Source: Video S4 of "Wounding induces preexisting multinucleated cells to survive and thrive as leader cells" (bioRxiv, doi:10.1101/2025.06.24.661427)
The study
The authors use sheets of MDCKII cells, a dog kidney epithelial line, to study cells with more than one nucleus and test what they do, if anything, when the sheet is wounded.

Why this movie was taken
It compares two sheets facing the same cell-free gap, made by removing a 2-well culture insert. Left: wild-type cells mixed 3:1 with untreated cells expressing mCherry-H2B (a nuclear label). Right: the same mix, but the H2B cells were first made multinucleated with overnight blebbistatin, a myosin II inhibitor that blocks cytokinesis. The grey image shows the cells and gap; no fluorescence colour is shown. Arrows are from particle image velocimetry (PIV): direction shows local movement, colour shows speed from 0 (dark blue) to 50 µm/h (dark red). Arrows in or beside the empty gap may be unreliable. The clock is hh:mm, from 00:00 to 11:45, with 15 min between frames. No scale bar is visible.

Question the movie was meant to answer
Does including multinucleated cells change how a sheet moves and covers the gap, compared with the control sheet?

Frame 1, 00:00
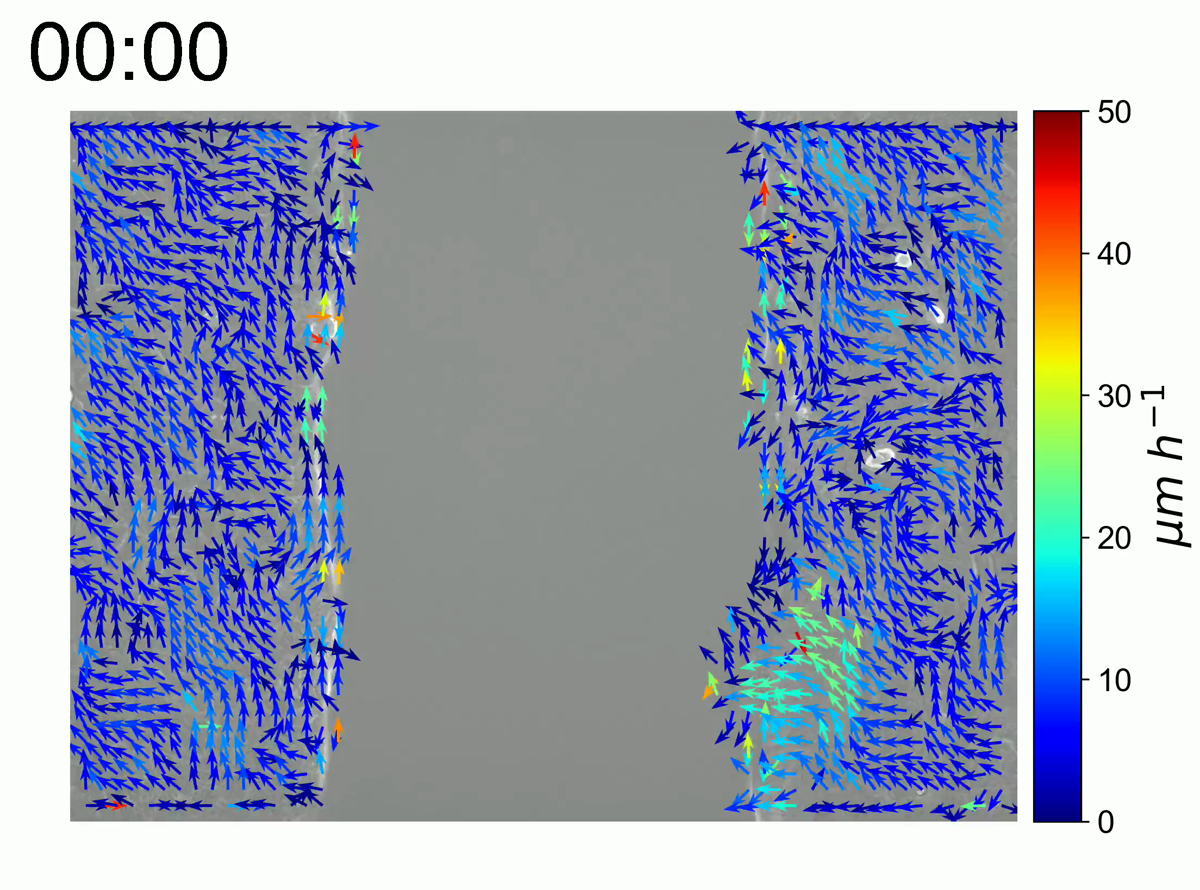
Two MDCKII monolayers face each other across bare substrate, each a sheet of kidney epithelial cells coupled by E-cadherin junctions and anchored by integrin adhesions. In such sheets, lifting the insert gives edge cells free space without much tearing. Over the following hours they typically polarise, extend Rac- and Arp2/3-driven lamellipodia and pull on the cells behind, so motion spreads back from the margin through junctions and actomyosin. The right sheet contains cells that failed cytokinesis under blebbistatin. These are probably larger, with more cytoskeleton and adhesion per cell, and could lead, drag or alter the coupling of their neighbours; the movie tests whether their presence changes collective advance. Individual multinucleated cells cannot be identified here, because the H2B signal is not shown.

At this point neither sheet has mounted a coordinated advance: most of both margins is fairly straight, as the insert left it, and most cells move below about 10 µm/h. Many vectors in both sheets share an upward-left bias, away from the gap on the control side and toward it on the other, so some may be stage drift. One exception is a group of cells at the lower margin of the multinucleated-mix sheet, moving gapward together at roughly 15–25 µm/h where the margin already stands slightly ahead of its neighbours, perhaps an early local response or an uneven starting edge. The isolated fast arrows along the edges are unreliable.

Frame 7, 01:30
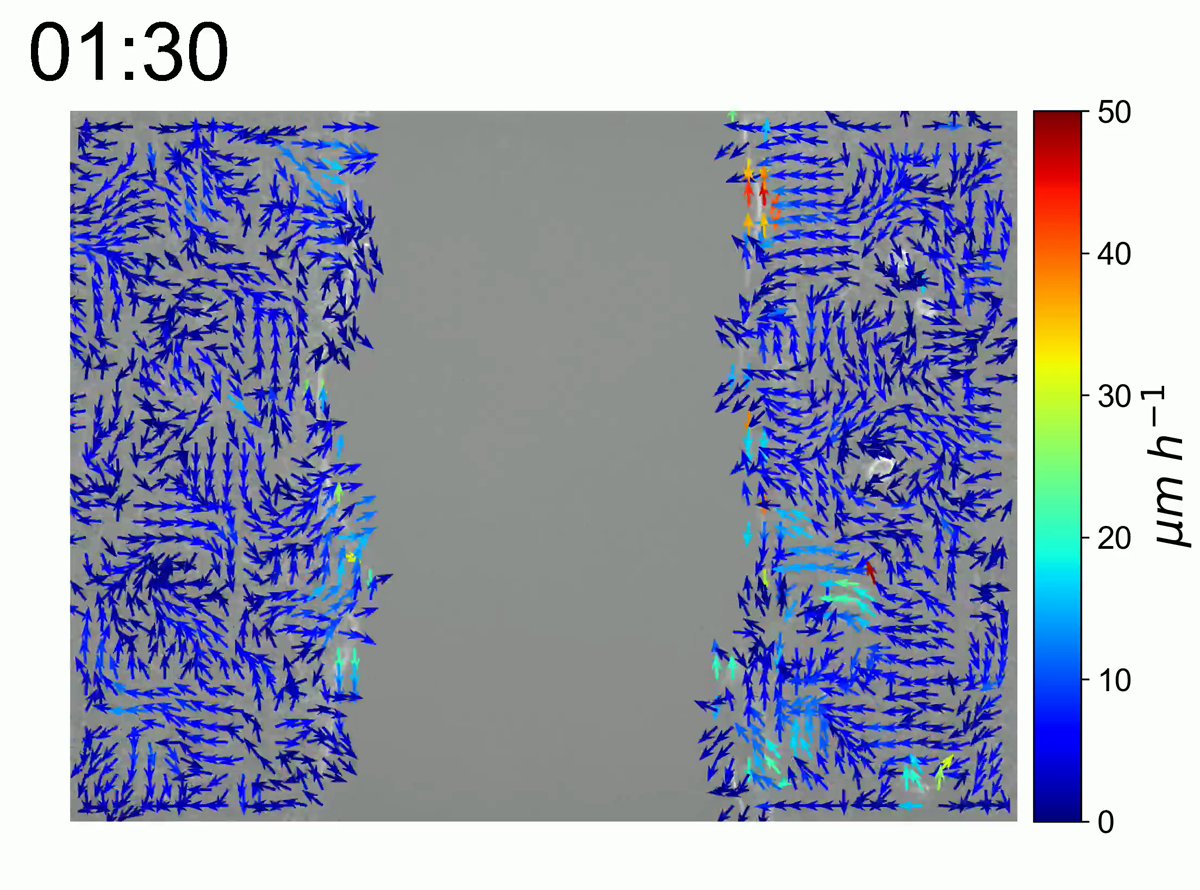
Both sheets are starting to respond to the free edge, but only locally. In the control sheet, small groups of margin cells now move gapward, at roughly 10-15 µm/h in the lower-middle group, and the once fairly straight edge has become gently scalloped. These cells are probably anchoring new lamellipodia on the bare substrate. The cells behind them mostly turn in slow, differently oriented swirls, as coupled cells do when pushing and pulling without a common direction, so little of the edge cue seems to have spread inward.

The multinucleated-mix sheet shows deeper order in places: near its upper margin, several rows behind the edge point gapward, still mostly below 10 µm/h. That could mean stronger front-to-rear coupling, but one frame cannot show it lasts.

The shared upward-left bias has faded, consistent with early drift or settling. The fast lower group of the mixed sheet has fragmented into shifting patches, yet through 01:15 the lower half kept moving faster and more gapward than the upper half. By 01:30 most cells there are slow too, so the region is intermittently active rather than steadily advancing. The gap has narrowed only slightly.

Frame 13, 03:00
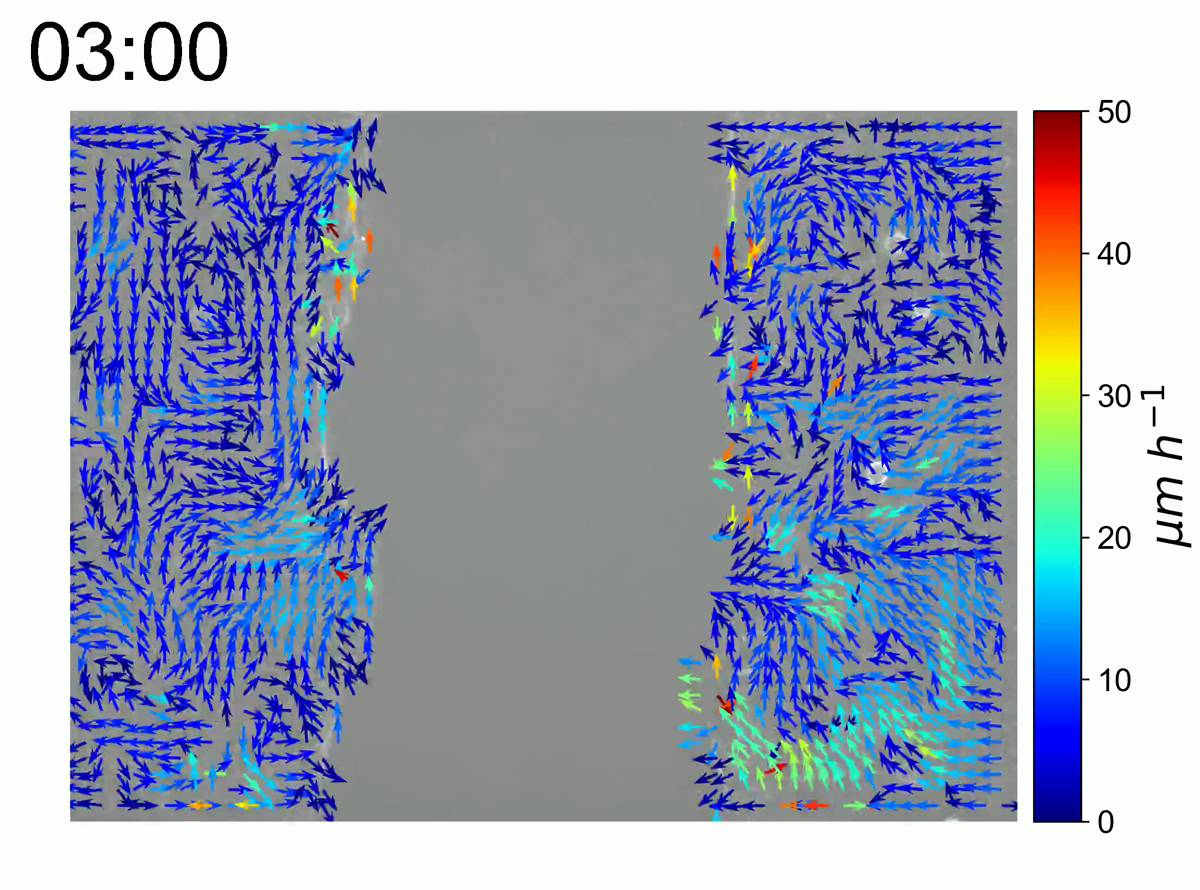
The two sheets are now organising differently. In the multinucleated mix, cells well behind the margin move broadly gapward. The lower half streams obliquely, with a median near 11 µm/h; its lowest rows are fastest, about half of them at 15-25 µm/h, and they move along the margin at least as much as into the gap. The rows farthest from the edge also join in, at about 8 µm/h. This fast region has recurred since 01:45, weakening around 02:15. Such depth suggests junctions and actomyosin are passing pull or polarity between rows, though local crowding or cell density could also drive it. Whether multinucleated cells are the source can't be seen.

The control sheet still circulates in its upper part, and many cells near that edge slide along it. Its lower-middle margin has become a broad bulge, and by 03:00 the cells behind it turn together toward and along the gap at about 10-15 µm/h, a probable early cohort pulling on followers.

Both sheets shared an upward-left bias at 02:00, probably drift, which would flatter the mixed sheet. Fast flow has yet to become much closure: the gap has narrowed only by about a tenth.

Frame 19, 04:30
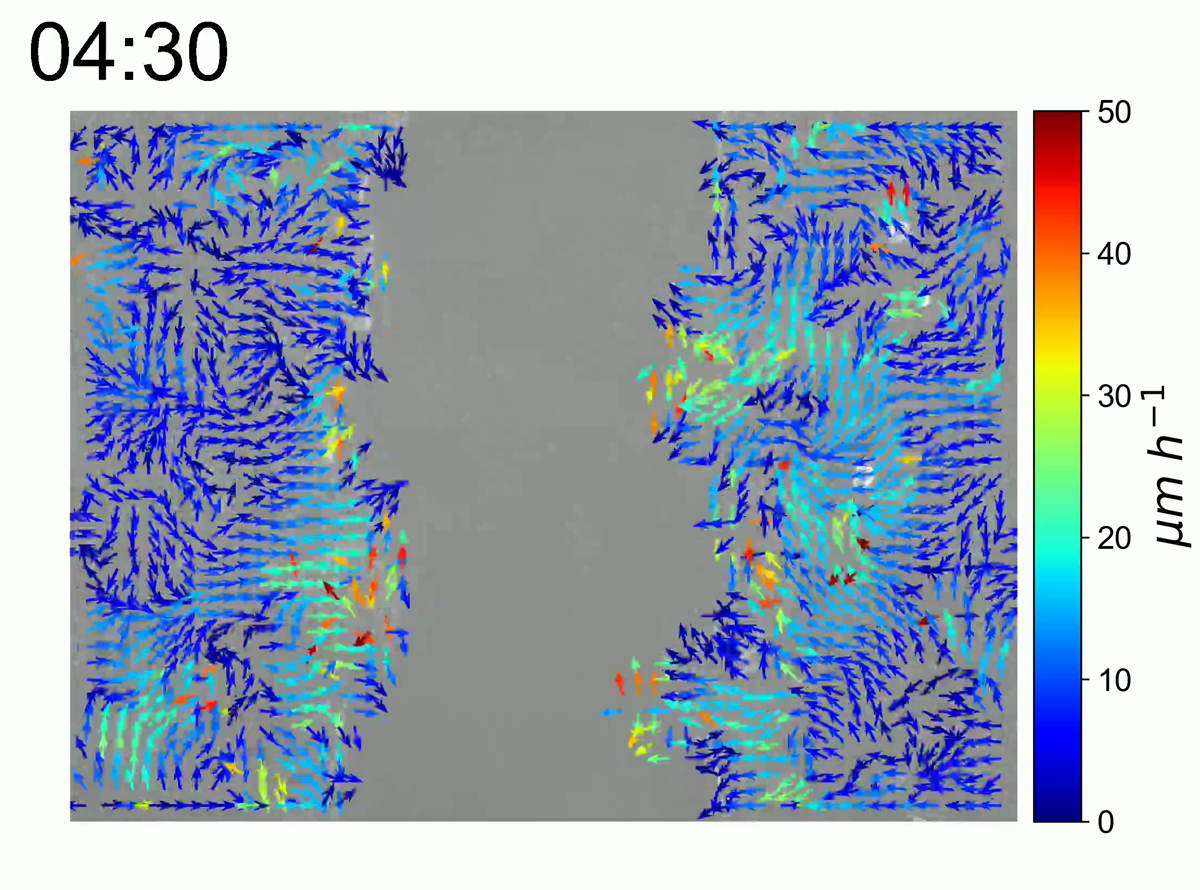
The multinucleated-mix sheet is now turning its internal flow into advance, but through two fingers rather than an even front. The lower finger emerged around 03:30, from a stretch of margin that already stood slightly ahead and that the fast stream had been reaching; the second appeared higher up by about 04:00. The edge between them lags. Cells behind the lower finger move gapward at roughly 15-20 µm/h, and much of the middle of the sheet moves at 10-20 µm/h, though not all of it toward the gap. Flow preceding the lower finger suggests its site was partly set from behind the edge. In other MDCKII sheets, followers a few rows back develop raised traction before a leader appears and pull on the future leader, helping it protrude (PMC6110746); the flow here fits that but could equally be pushing. In other MDCK work, RhoA-active leaders head such fingers and actomyosin cables restrain their flanks; whether multinucleated cells lead here is unknown.

The control sheet is catching up in part. Its lower-middle bulge has widened, and several rows behind it now align gapward at about 10-20 µm/h. A faster patch near its upper margin faded after 04:00, and the deeper cells still move in mixed directions. The control therefore has inward coordination too, so far in one main cohort.

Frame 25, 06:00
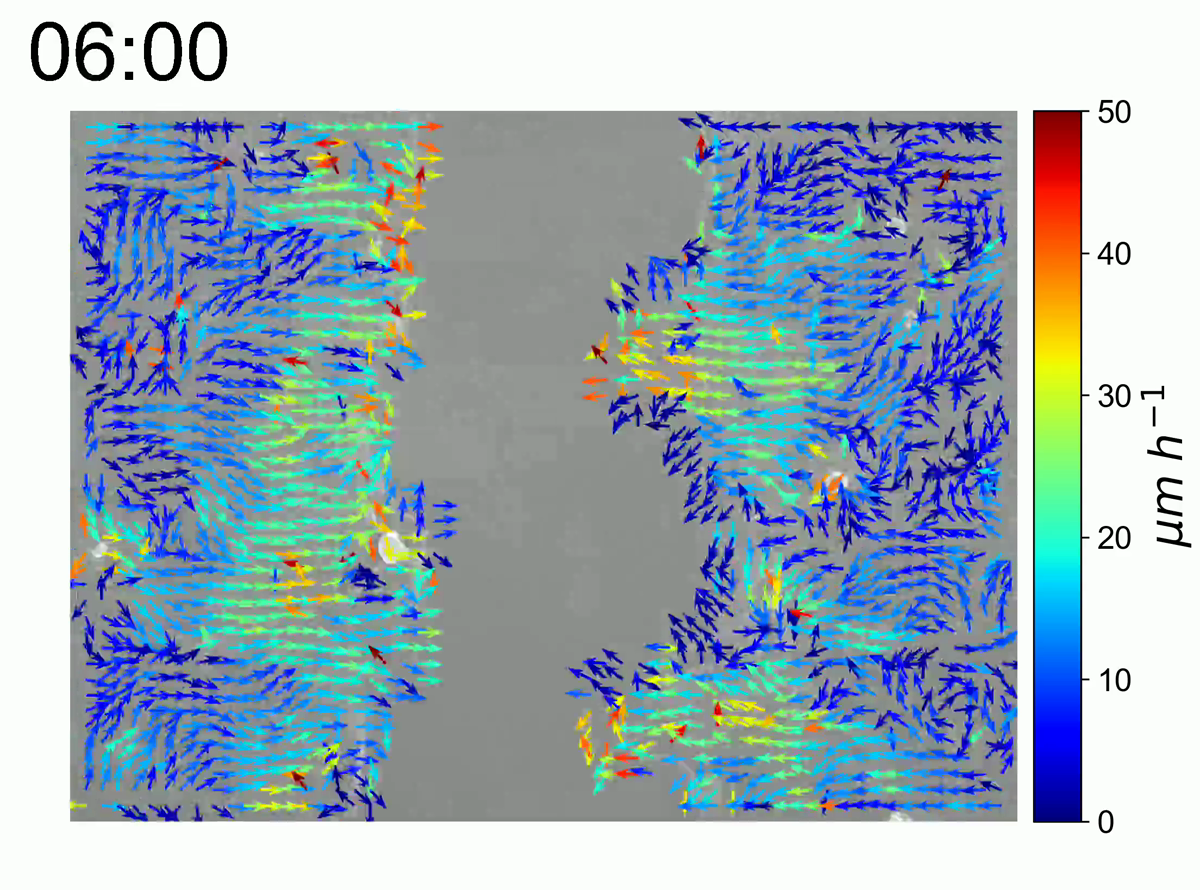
The control sheet has now recruited most of its margin into one broad advance. Gapward motion strengthened around the lower-middle cohort, while separate groups at the upper edge also began moving. By 05:45-06:00 these had largely merged into a band many rows deep, mostly at 15-25 µm/h. Neighbours are probably aligning their polarity as tension passes through E-cadherin junctions, along the edge as well as inward; the deepest cells move at only about 10 µm/h, but many of them now also head gapward.

The multinucleated mix instead channels its advance into the same two fingers. Both have lengthened, the upper one after a surge around 05:30-05:45, with followers at about 20-25 µm/h, while the edges between and above them lag. Many far-rear cells are now slow, at a median near 7 µm/h, and disordered, so the mix's deep coordination at 03:00 was an earlier onset rather than a lasting advantage. Because the sheets move in opposite directions, shared drift cannot explain both flows.

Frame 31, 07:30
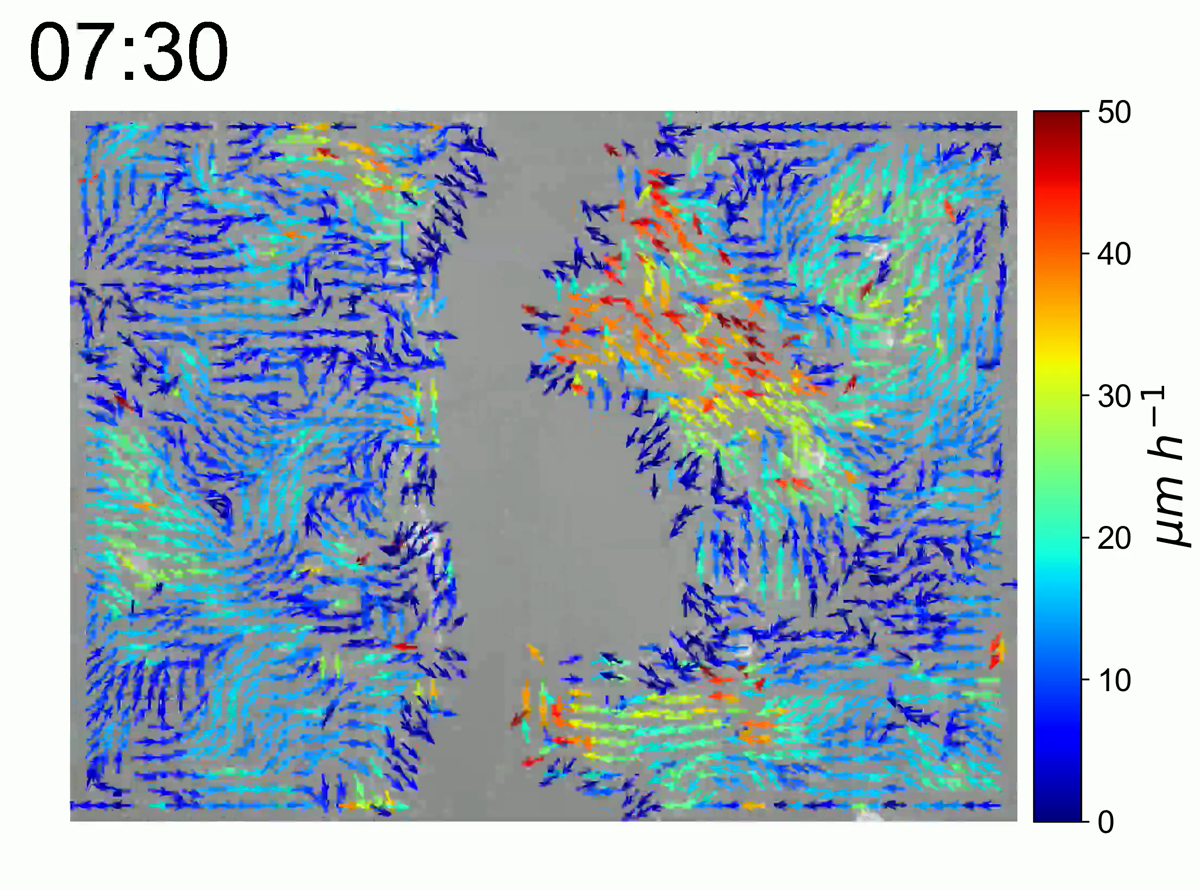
The multinucleated-mix sheet is feeding its upper finger from a widening pool of followers. Cells in it accelerate from about 20-30 to 30-45 µm/h, fastest at 07:15-07:30, in an oblique stream reaching many rows back. The finger also broadens as cells on its upper flank join. Cells behind the lagging edge between the fingers increasingly turn toward it, moving along that edge rather than into the gap. The response has also reached the upper rear, where a group speeds up from about 7 to 20 µm/h between 06:00 and 07:30. Leader traction probably stretches these followers and aligns their motility through junctions; in other MDCK sheets, stretch from leader cells sets off ERK waves that direct followers (PMC8548211). Pushing from behind could also contribute. The lower finger keeps lengthening at about 20-30 µm/h.

The control sheet held its broad advance until about 07:00, then its front rows weakened: cells near the edge slow from about 20 µm/h at 06:00-06:15 to 12 at 07:30, with swirls appearing there. Deeper rows still move mostly gapward at about 11 µm/h, and the margin gained ground over the interval, so the cohort lost speed at its front rather than collapsing. Drift cannot explain the contrast, since each sheet moves toward the gap, in opposite directions.

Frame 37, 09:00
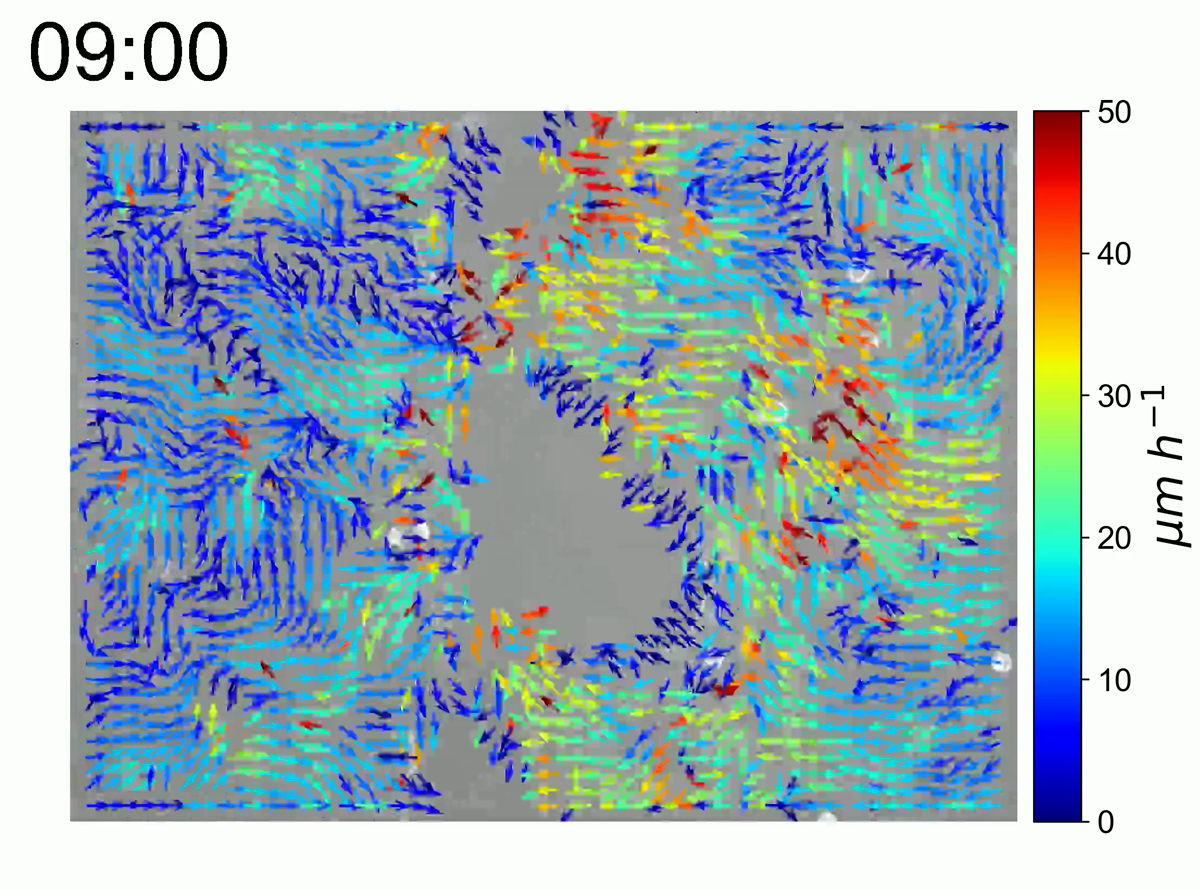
The mixed sheet's two fingers have now crossed about three fifths of the original gap. By 09:00 the upper one appears to reach the control margin, with a strip still open above it, while the lower one remains just short of contact across a narrow channel. A large pocket of bare substrate is thus nearly enclosed between them. The control margin gained little in this interval, though it has covered about a third of the gap since the start, so the mixed sheet did most of the bridging. Where the fronts meet, cells probably begin forming E-cadherin contacts and restraining protrusion, though the vectors there are too unreliable to show it.

Fast motion has also spread rearward. The upper finger's followers ease from about 30-45 to mostly 20-35 µm/h, while cells far behind the lagging edge rise to about 20-35 µm/h, the fastest near 40, by 08:45-09:00. Such delayed rear motion is consistent with relay of pull through the junctions; in other MDCK sheets, velocity waves start at the front and travel backwards (PMC5990758). The margin above the upper finger also surges, yet the deepest part of the pocket barely advances.

The control sheet stays mostly below 15-20 µm/h, apart from faster groups such as a mid-margin cohort. Whether multinucleated cells cause this difference remains hidden.

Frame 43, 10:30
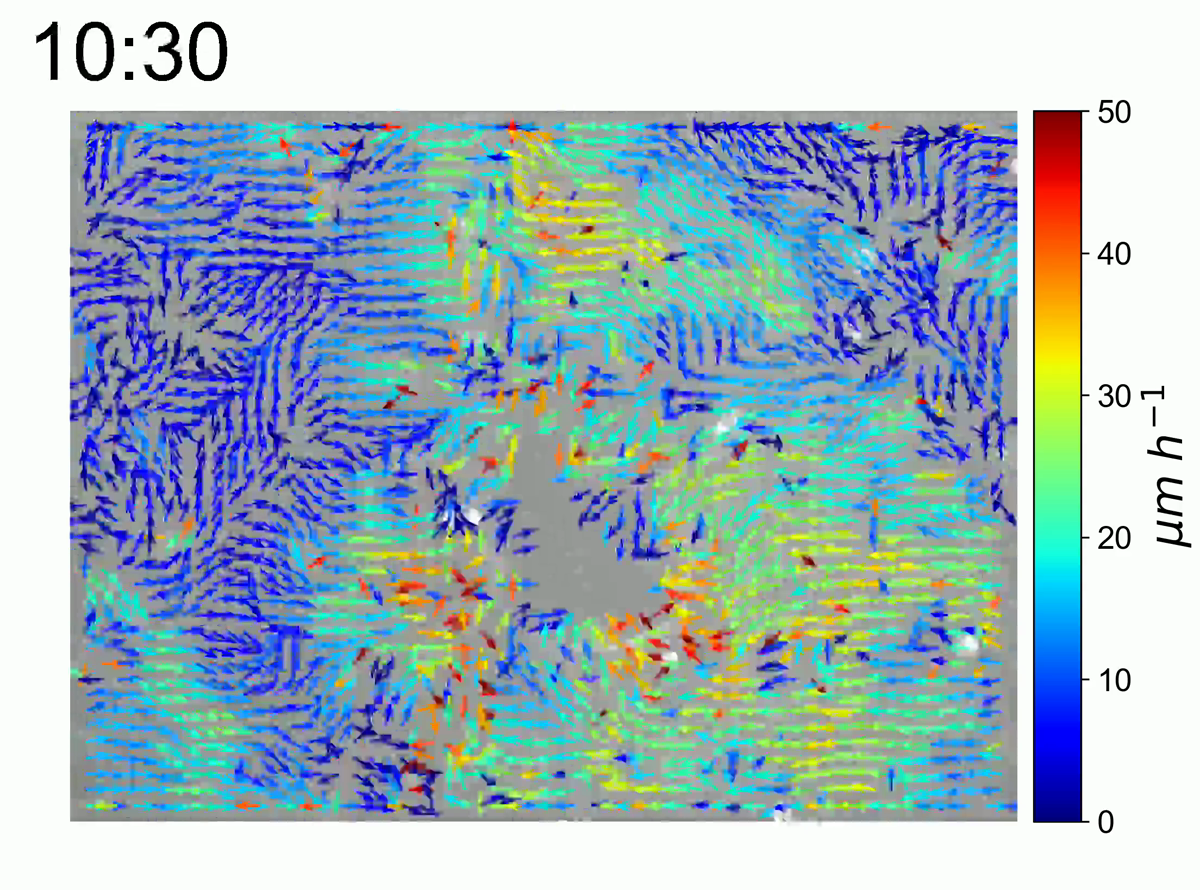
The two sheets are joining into one layer around a shrinking enclosed pocket. The upper passage was bridged by about 09:45. A channel beside the lower finger stayed open longer and largely closed only around 10:00-10:15. Contact does not halt the upper finger at once: its followers still move at roughly 20-30 µm/h at 10:30, so cells probably keep pushing or crawling while new E-cadherin contacts mature.

The control sheet now contributes more. Around 09:30, its mid-margin cohort surged to 25-45 µm/h and carried that edge forward, so the sheet was not incapable of fast local advance, although most of its interior stays slow.

The mixed sheet, by contrast, sustains a broad gapward stream of about 20-30 µm/h across its lower and middle parts. The pocket narrows from several sides, but its deepest recess still lags. Lamellipodial crawling probably dominates, perhaps aided by actomyosin cables along concave edges; actin is not visible here.

